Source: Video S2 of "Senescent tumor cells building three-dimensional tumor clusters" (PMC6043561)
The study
The authors grow dense monolayers of MDA-MB-231, a highly malignant human breast cancer cell line, in which some cells spontaneously become senescent (permanently arrested, very large and thin, with a 'fried egg' shape). They film how these cells and their non-senescent neighbours interact, and build a computer model of it.

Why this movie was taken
It accompanies the figure on the behaviour of non-senescent cells next to a senescent cell, including cells that divide there. It is a single-panel phase-contrast time-lapse of live, unstained cells, with no drug or genetic treatment described. In phase contrast the area covered by a senescent cell looks like a dark 'hole' in the layer. Small coloured dots in the first frame are not explained in the text; they probably mark individual cells being followed. The printed clock runs from 0.0 to 7.2 h, about 5 min per frame over 88 frames. No scale bar is visible in the first and last frames.

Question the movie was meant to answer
What do the non-senescent cells around a senescent cell, dividing or not, do over several hours, and where do they go?

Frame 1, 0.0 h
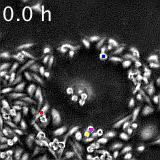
A single senescent MDA-MB-231 cell occupies the centre of this monolayer, spread so thin that its cytoplasm barely retards light and reads as a dark hole. Its thicker nuclear region forms the faint, broad glow near the middle, the yolk of the "fried egg". Senescent cells have left the cell cycle for good but stay metabolically active and adherent, and they typically keep growing and spreading. Their non-senescent neighbours here are small, thicker and therefore brighter, with the spindle shapes of motile mesenchymal-like cells. They pack densely to the left and below, and form a thinner, looser band above. Few lie on the senescent cell: four compact, round bodies sit beside its nuclear region, and could be dividing, loosely attached or dying cells; one frame cannot tell. A smaller bright spot lies within the nuclear glow.

The marked cells, probably the ones being followed, sit at or near the rim: one rounded cell at the upper edge, two close together at the lower edge, and one in a cluster at the lower left. Rounding would fit mitosis, but division is not yet shown. The movie asks whether such cells and their daughters stay at the border, cross onto the senescent cell, or move away. The dark area beyond the upper band may be another senescent cell or bare substrate.

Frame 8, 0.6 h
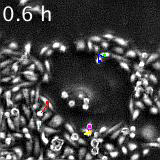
The rounded cell on the upper rim divides, which supports mitosis as the cause of its rounding. By 0.2 h two daughters are visible and tracked. One stays against the rim and elongates along it, while its sister extends a short way onto the senescent cell's territory, remaining within about a cell length of the border. Daughters normally re-form adhesions and respread after cytokinesis, probably what is happening here.

The marked cell at the lower left shifts quickly toward the border, is round at 0.1 h, and by 0.3 h has stretched into a spindle parallel to the edge. It may be respreading after division, but its division is not clearly shown. The lower pair stays together at the rim, perhaps as recent sisters.

Unmarked neighbours rearrange along the border, yet the dark territory stays open. The round bodies near the senescent nucleus shift slightly apart without spreading or dividing, favouring loosely attached or dying cells over mitotic ones.

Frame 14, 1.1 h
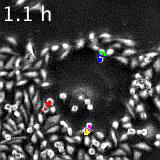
The non-senescent cells keep reshaping and dividing along the border without invading the senescent cell. An unmarked round cell at the lower-left rim lengthens by 1.0 h and by 1.1 h is two connected bodies lying roughly parallel to the edge. This is probably anaphase and cytokinesis, leaving both daughters at the border.

The marked lower-left cell gives up its stretched shape from about 0.8 h and is round and bright-rimmed by 1.1 h, at the edge of the dark territory. This weakens my earlier suggestion that it was respreading after division: it may be detaching some adhesions, or entering mitosis. Overlapping neighbours make its outline uncertain.

The upper sisters remain close. The rim-side daughter shortens again, so its elongation was not stable respreading, while the other advances no farther inward. The lower pair also stays put. The bodies near the senescent nucleus drift only slightly and still do not spread, consistent with weak attachment.

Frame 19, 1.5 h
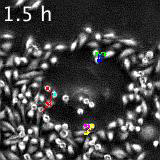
The marked lower-left cell divides at the border, so its rounding was preparation for mitosis; this corrects my earlier idea that it might be respreading after division. Still round, it glides upward along the edge at 1.2–1.3 h, pauses, and by 1.5 h is tracked as two small round daughters. Mitotic cells shed most of their adhesions, so this slide may be passive jostling by neighbours rather than crawling. One daughter lies slightly more over the senescent cell's territory, but neither has spread there.

The unmarked dumbbell at the lower-left rim breaks its thin link by 1.3 h, completing cytokinesis. Its two small daughters stay at the rim beside a larger neighbour, which by 1.4 h is a dark-centred ring and probably in mitosis. The upper rim-side sister slips along the border while its partner holds position, and the lower pair rearranges side by side. Many left-hand neighbours also become compact, too many for all to be dividing.

The senescent cell itself is in motion. Its nuclear glow has shifted about a diameter toward the lower rim since the start; the outer round bodies follow but end up somewhat farther from it. On the opposite flank a faint arc has moved nearly two diameters inward, perhaps a fold carried by slow cytoplasmic flow. Such flow is evidently not drawing in every body.

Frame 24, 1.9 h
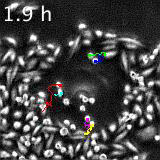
Newly divided cells now move onto the senescent cell's territory, which qualifies my earlier picture of cells staying at the border. Both lower-left daughters lengthen at about 1.6 h. The upper one steps inward by about a cell length by 1.7 h and then holds, while her sister follows more gradually through 1.9 h, so they end one above the other. Their lengthening suggests they are regaining adhesion and crawling after division, although pushing by crowded neighbours could contribute. Whether they sit on top of the senescent cell or slip beneath its thin margin cannot be told here.

One of the lower pair also leaves the rim toward the senescent nucleus, mostly after 1.8 h, with its partner close behind. The upper sisters instead slip leftward, roughly along the border, still rounded and close together.

The two daughters of the dumbbell stay small and round at the lower-left rim, next to the larger ring-shaped cell. Farther left, another unmarked round cell becomes two-lobed by 1.9 h, possibly dividing. The bodies near the senescent nucleus shift only slightly and remain unspread, and most of the territory stays open.

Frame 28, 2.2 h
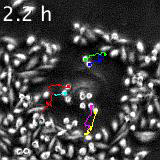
All three tracked pairs now converge on the senescent nucleus, extending the inward movement seen at 1.9 h. The lower pair travels farthest, about two cell diameters at roughly one diameter every ten minutes, until it joins the round bodies there. The lower-left daughters advance about a cell length. The upper sisters turn from sliding along the border to a diagonal inward path, each pair staying together.

The travellers remain compact rather than becoming spindle-shaped, so my crawling explanation looks less secure. They may be riding on the senescent cell's upper surface, carried inward by rearward actin flow, as small objects bound near the edge are on other spread cells (PMC5299216). The lower pair moves several times faster than the faint arc seen earlier, however, so active crawling, attraction or pushing remain possible. The bodies beside the nucleus shift in the same direction as its faint glow, which suggests attachment to the senescent cell.

At the lower-left rim the large ring-shaped cell divides at 2.2 h. One product joins the dumbbell's two round daughters; the other lengthens at the border. Farther left, a compact cell seems to give way to a spindle by 2.1 h, probably by respreading. In the upper band, a long process disappears just before 2.2 h, probably retracting, while most border neighbours stay outside.

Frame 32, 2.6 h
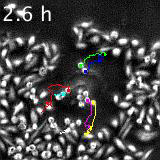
The upper sisters and lower pair keep closing on the senescent nucleus from opposite sides, still compact. The upper sisters move another cell length inward, mostly after 2.4 h, while the lower pair slows beside the round bodies, which gather more tightly next to the nuclear glow. Open territory now lies behind both pairs, so pushing by border neighbours is unlikely. Opposed paths that end near the nucleus fit the senescent cell's rearward actin flow, known in other spread cells to slow behind the leading edge (PMC5299216), though active crawling toward the cell centre would look the same.

The lower-left daughters nearly stop short of the nucleus. One of the original round bodies meanwhile slides more than a diameter outward, against the general direction, until it lies beside them. Uniform transport predicts neither the stall nor this outward step; attachment probably differs between cells, or some crawl.

At the lower-left rim, the spindle I read as respreading disappears at 2.4 h, and two compact bodies occupy its place by 2.5 h. It probably retracted, so its spreading was brief; that seems quick for mitosis, and a neighbour may have moved in. Long spindles farther up the left rim also shorten or withdraw. Tracking now starts on the outer product of the 2.2 h division, still at the border with the other recent daughters.

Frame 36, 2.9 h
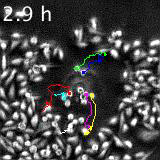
The cells' approach to the senescent nucleus now slows. The upper sisters advance less than before, the rim-side sister covering about a cell diameter and its partner very little. The lower pair and the round bodies shift a little farther in the same direction, but the nuclear glow moves that way too, by about half a diameter. Much of this step therefore keeps pace with the senescent cell rather than bringing the cells closer to its nucleus. Weaker rearward flow near the nucleus could explain the slowing, as could crowding. The lower-left daughters still barely move, while the unmarked round cell beside them swings around to their nuclear side below. That separate motion suggests weak attachment or local crawling.

On the left, several neighbours withdraw or regroup, widening the open territory. One border cell extends a thin process across it at 2.7 h and keeps it through 2.9 h without its body following, probably probing without gaining firm traction.

In the upper band, a round cell becomes lobed by 2.8 h and two or more bodies by 2.9 h, probably by dividing. At the lower rim, the marked product of the 2.2 h division rounds and rejoins the three other recent daughters, edging slightly inward.

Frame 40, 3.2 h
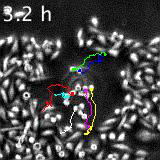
Four recently divided border cells now move inward together. From about 3.1 h the marked lower-rim cell travels roughly three cell diameters toward the senescent nucleus, at about one diameter every five minutes, and three unmarked round neighbours move with it. Followed back along the rim, the marked cell and one companion come from the ring that divided at 2.2 h, and the other two from the dumbbell that separated at 1.3 h. The delay between division and departure therefore varies, from about an hour to nearly two. Departing together suggests a shared trigger, or daughters that hold on to each other.

A few steps away, a trio of equally round cells, with no clear division behind it, stays at the rim. Rounding alone is therefore not enough. Recent division, release from neighbours or attachment to a moving part of the senescent surface may each matter.

Nearer the nucleus, the lower pair still advances by about a cell diameter, so the slowing I described is not a stop. The upper sisters shift sideways around the nuclear glow rather than farther in, drawing closer together, while the lower-left daughters only creep inward.

At the left border, a cell with a drawn-out process rounds into a dark-centred ring, either entering mitosis or loosening its adhesions. The thin probe noted earlier is gone, probably retracted, while a neighbour below it lengthens toward the open territory.

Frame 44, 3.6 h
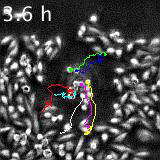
The second group slows as it reaches the cells already beside the senescent nucleus. The marked lower-rim cell moves over two diameters farther in, mostly at half its earlier pace or less after 3.3 h, and its round companions string together against the lower pair. That fits rearward flow fading toward the nucleus, though physical blocking by the crowded cells is now as likely. The lower pair still advances about a diameter, while the upper sisters slide slightly sideways around the nuclear glow.

The lower-left daughters' stall was temporary for at least one: by 3.4 h it is tracked past its sister to her nuclear side, as the unmarked round cell merges into the same clump. Sudden release of an adhesion may explain this, but overlap leaves identities uncertain.

The round trio stays at the rim, again showing that rounding is not sufficient for entry. The dark-centred ring drifts along the left border without clearly dividing. Above it, a spindle pointing into the territory withdraws by 3.5 h, leaving a rounded cell.

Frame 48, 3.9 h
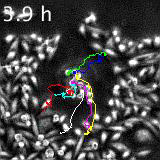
Cells from opposite sides now meet beside the senescent cell's nucleus. The lower pair advances nearly two diameters, bending sideways from about 3.7 h until one member meets the upper sisters, which barely shift. Opposed streams ending in one clump fit rearward flow that converges near the nucleus, but equally cells crawling toward an attractive centre. The bend suggests that cells are diverted by the crowd or the nucleus, although active crawling could also steer them.

The marked lower-rim cell almost stops at the near edge of this clump, strengthening the case for crowding or weak flow there. One lower-left daughter moves about a diameter farther in while her sister holds position, so attachment still differs between neighbours.

At the lower rim, a broad, pale body gives way by about 3.7 h to several compact ones that stay near the border. They may be daughters after division, but separation within one frame could also mean overlapping cells came apart. Right-hand neighbours round up and regroup without entering; with the left-hand neighbours drawn back, the open territory has by now shifted toward the left and the upper band.

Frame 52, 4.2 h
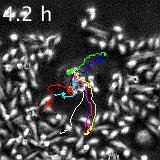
Compact cells keep collecting beside the senescent nucleus, but movement there now becomes rearrangement within one crowded clump. The leading member of the lower pair advances about a diameter and joins the upper sisters, which barely move. The marked lower-rim cell creeps inward and the lower-left daughters shift only slightly, consistent with crowding, weakening rearward flow, or both.

Its string of round companions still travels about two diameters, mostly after 4.0 h, and slips along the clump's outer flank. I described this string as blocked at 3.6 h, but the crowd now looks more like an obstacle that diverts cells; movement evidently continues beside it.

Most border neighbours remain outside. In the upper band, a spindle at the edge disappears between 4.1 and 4.2 h, leaving compact cells farther back, probably after retracting. Near the lower right, elongated cells likewise give way to compact ones by 4.2 h. Adhesion turnover could explain both changes; overlap prevents calling either a division. The lower-rim round cells still do not move in.

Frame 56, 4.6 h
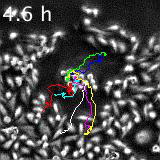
The cells gathered beside the senescent nucleus now barely advance inward and mostly reshuffle, as expected if rearward flow ends there, though crowding would also hold them. The rim-side upper sister slides about half a diameter around the clump's far side, with the leading member of the lower pair close behind. The lower-left daughters and marked lower-rim cell shift little. The string of round companions, still moving at 4.2 h, now also stalls on the opposite flank. One unmarked round cell edges slightly outward by 4.6 h, suggesting local displacement or weak attachment rather than continued transport.

At the lower-left rim, a spindle pointing into the territory withdraws and rounds by 4.4 h, joining several compact cells there. A neighbour draws out, then shortens slightly inside the border by 4.6 h, perhaps starting to enter. A nearby dark-centred ring gives way to smaller bodies, by division or fragmentation. In the upper band, a round cell lengthens along the border, probably respreading among neighbours rather than onto the senescent cell.

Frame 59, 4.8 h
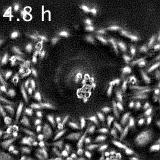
The cells collected on the senescent cell now behave as one cohesive cluster. Its far flank leaves the upper edge of the nuclear glow in one quick shift of about two diameters at 4.7 h. By 4.8 h the loose arc has folded into a compact column beside the glow, with one round cell at its nuclear-side tip only loosely attached. The members stay rounded and touching, so cell–cell adhesion probably holds them together while their grip on the senescent surface stays weak; in other cultures of this line, non-senescent cells adhere much less to senescent cells than to each other (PMC8907270). The stall I described at 4.6 h was therefore not a fixed endpoint. The track overlay ends at 4.7 h, so the marked sisters can no longer be identified.

The senescent cell is itself migrating. Since the start, its whole territory has shifted about three small-cell diameters toward the upper and left bands, a fifth of its own width, while its area stays similar and a large cell outside the border stays put. Its neighbours evidently make way on one side and close in behind.

At the lower-left rim, compact cells give way to a spindle pointing into the territory, suggesting respreading at its edge, while a neighbouring spindle withdraws and rounds.

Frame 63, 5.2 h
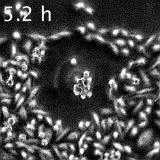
The cells on the senescent cell tighten into a rounder rosette. Their column loosens into separate upper and lower lobes through 5.0 h, then closes up by 5.1–5.2 h while its centre barely moves. Compaction without net travel suggests cell–cell adhesion now dominates, with weak or balanced forces beneath.

Cohesion is not complete. A round cell has stood loosely at the cluster's upper tip since 4.8 h. At 5.2 h that tip is missing and a single bright round cell lies about two diameters away, past the nuclear glow. It was most likely released from the cluster; settling from the medium would be a less economical explanation.

The lower-left spindle pointing into the territory shortens from 4.9 h and ends up lying along the rim, so that probe failed. Along the upper border, a compact cell lengthens tangentially, supporting respreading among neighbours. At the lower rim, one narrow body gives way to two round ones at 5.2 h, probably a division. The territory stays open.

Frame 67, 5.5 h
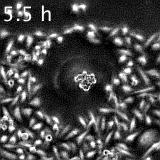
The lone round cell, probably shed by the cluster, now travels outward, so the senescent cell's centre does not hold every cell that reaches it. It lingers near the nuclear glow, then crosses several diameters after about 5.2 h and reaches the upper-left rim by 5.4–5.5 h. It may be crawling, or drifting with little attachment. A surface that only carried cells inward would not allow drifting out, so crawling now looks more likely for this cell at least.

The gathered cells instead stay cohesive. Their rosette loosens, with a small group trailing at its lower end at 5.4 h, then pulls into a tight three-lobed clump nearer the nuclear glow by 5.5 h. Such opening and rapid closure suggests cell–cell contacts that stretch and recover, so the compaction at 5.2 h was not final.

At the upper-left rim, a granular mass opens into several round cells, too many for one division; probably a pile coming apart, though dying cells are possible. At the lower rim, at least one of the two round cells lengthens by 5.3 h, compatible with respreading at the border after division. Spread border cells still do not cover the territory.

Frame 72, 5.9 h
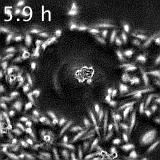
The gathered cells still move as one unit, and the cluster now creeps back toward the senescent nucleus. Its three lobes close into a compact block by 5.7 h, which then shifts roughly a cell diameter toward the nuclear glow, turning and leaving one round cell protruding by 5.9 h. Cell–cell adhesion probably holds it together; residual rearward flow or active crawling could move it.

At the lower-right rim, a drawn-out string of cells collapses after 5.5 h into several round ones just inside the border. They edge slightly outward by 5.9 h, again showing that rounding does not guarantee inward transport.

The pile at the upper-left rim lines up and stretches along the edge, so at least some of its cells are alive and respreading. The lone outward traveller seems to merge with this border. On the left, a process reaching inward by 5.8 h shortens by 5.9 h, and a gap opens in the upper band, probably as cells retract. No spread cell occupies the territory.

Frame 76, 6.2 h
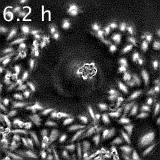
The gathered cells stay beside the senescent nucleus as one cohesive unit. Their cluster arches at 6.0 h, pulls compact at 6.1 h and closes into a rosette by 6.2 h, shifting less than a cell diameter. Cell–cell adhesion probably lets members change places while the whole is held, with transport weak or balanced beneath it.

At the lower-left rim, round cells line up from 6.1 h and lengthen into a row along the border. They evidently regain adhesion, but spread along the senescent margin rather than across it, perhaps because that surface offers poor traction.

Along the upper band, the strand of elongated cells shortens and rounds, leaving single cells stranded and the gap wider. This fits retraction from both sides. The stretched upper-left pile also breaks into granular clumps by 6.2 h, so its respreading was brief at best, and dying cells remain possible. The lower-right round cells fold back into the border. None of these border cells joins the cluster.

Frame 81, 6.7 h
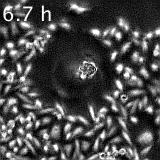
The gathered cells keep exchanging places without travelling, which supports a cohesive but weakly anchored cluster. Its lower lobes fan apart at 6.3 h, pull together by 6.4 h and round up again, leaving one cell protruding by 6.7 h. Any remaining transport beneath it is evidently balanced or too weak to move it.

At the lower-left rim, a cell swells into a dark-centred ring at 6.4 h, then gives way by 6.5–6.6 h to a spindle pointing slightly into the territory, with a smaller bright body at its base by 6.7 h. Division is possible, but so is quick rounding and respreading. The row beside it persists to 6.6 h, then loosens.

Above the territory, the stranded round cell lengthens from 6.5 h and looks two-lobed, either dividing or respreading. At the right rim, a granular clump gives way to one ring-shaped cell, showing continued adhesion turnover or loosening.

A faint arc below the senescent nucleus condenses into a short patch, perhaps thickened cytoplasm shifting. No border cell joins the cluster.

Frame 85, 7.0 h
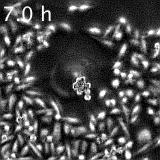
The gathered cells make another abrupt move as one unit, so the balanced stall at 6.7 h was again temporary. Their rosette opens, then by 6.8 h swings around the senescent nucleus from its flank to the side facing the lower rim, drifting a little farther afterward. A short chain of round cells trails toward the rim by 7.0 h. Cell–cell adhesion evidently still outweighs grip on the surface beneath; a slip off the nuclear bulge or uneven cortical flow could drive the swing.

In the upper band, the two-lobed cell separates into two bodies joined by a thin link, favouring division over respreading. The ring-shaped cell at the right rim becomes lobed, then several round bodies, so mitosis now looks likelier than the loosening I favoured.

Other right-hand spindles shorten and round; one compact cell sits just inside the territory from 6.9 h. The faint patch below the nucleus extends into an arc again, probably shifting senescent cytoplasm.

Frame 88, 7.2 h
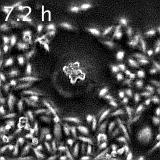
The cells on the senescent cell finish over its nuclear region. Their cluster retreats steadily from the lower-rim side by about two cell diameters, until by 7.2 h it covers much of the nuclear glow. Its trailing chain swings across, leaves one cell protruding, then folds in. This return qualifies my idea of slipping off the nuclear bulge: something keeps bringing the cluster back to the centre. Convergent rearward flow with cell–cell adhesion pulling in stragglers, or collective crawling toward the nucleus, would both fit. The faint arc on the flank keeps its distance from the nucleus, so it gives no sign of flow now.

At the lower-right rim, two round cells line up with the compact cell inside the territory by 7.1 h and lengthen slightly, as if linked or respreading. A neighbour stretches into a spindle along the edge, while a right-hand spindle rounds up, so adhesion turnover continues.

Over these hours, the tracked cells, most of them daughters of divisions seen at the border, collected beside the nucleus, while most neighbours stayed outside. The senescent cell kept its territory largely open, yet not in place: the whole area moved toward the upper and left bands by about a quarter of its width, carrying its nucleus and the cluster along.

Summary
A large, thin senescent cell holds an open territory in the monolayer, and rounded, newly divided neighbours leave its border and collect beside its nucleus. Rim cells divide at 0.2 h, at 1.1–1.3 h, by 1.5 h and at 2.2 h. By 2.2 h three tracked pairs head inward from different sides, still compact. Four daughters from the 1.1–1.3 h and 2.2 h divisions follow from about 3.1 h, at up to one diameter per five minutes, and the paths meet in one clump by 3.9–4.2 h. From 4.8 h the gathered cells move as one cohesive cluster that opens, closes and swings around, ending over the nuclear region at 7.2 h. Meanwhile the whole senescent territory migrates by about a quarter of its width, its area little changed. Border cells repeatedly round and respread, but mostly stay outside.

The cause of the inward journey is not shown. Rearward actin flow, which carries small attached objects on other cells (PMC5299216), is one candidate. Active crawling is another, perhaps guided by secreted factors, as proposed for this cell line (PMC8907270).

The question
The movie answers most of it. Followed cells go from the rim to the senescent nucleus, where they cluster (tracks at 2.2 and 3.9 h; cluster at 5.5 and 7.2 h). Division precedes most of these journeys: eight travellers can be traced to four divisions at the border, and the lower pair behaves like sisters although its division is not seen. Each pair travels together. Rounding alone is not enough, since a round trio stayed at the rim from 3.1 to 3.6 h. Nor does every daughter enter: products of a probable division at 5.2 h began to respread at the border. Non-dividing neighbours mostly stayed along the margin. One cell left the cluster at 5.2 h and reached the rim by 5.5 h, so arrival is not always permanent. With few, selected tracks ending at 4.7 h, the movie cannot give the probability of entry, or say whether cells travel above or beneath the senescent cell. The gathered cells keep bright outlines and stay mobile, so there is no sign of the engulfment described in other senescent tumour cells (PMC9632905).

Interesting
First, the cluster behaves like a small cohesive tissue, opening and closing while visibly shedding only one cell. In this line, non-senescent cells adhere far less to senescent cells than to each other (PMC8907270), which fits. Such clusters could perhaps detach together; I am confident of the cohesion, not of that outcome. Blocking candidate adhesion molecules and washing gently would test both.

Second, the senescent cell is not a static obstacle. Its territory and nucleus move toward the upper and left bands while a large cell outside stays put. Whether it crawls, or is pushed by uneven crowding, is unknown; traction force microscopy would help.

Third, the flow idea has mixed support. A faint arc moves inward on one flank between about 0.3 and 1.4 h, roughly one diameter every 30–45 min, but the fastest cells move several times quicker. Round bodies beside the nucleus move slightly apart in the first hour, and the later arc on the other flank keeps its distance from the nucleus. Phase contrast cannot identify these arcs. Imaging labelled actin with inert surface beads would show whether flow alone moves passengers; a gradient of senescent-conditioned medium would test attraction.

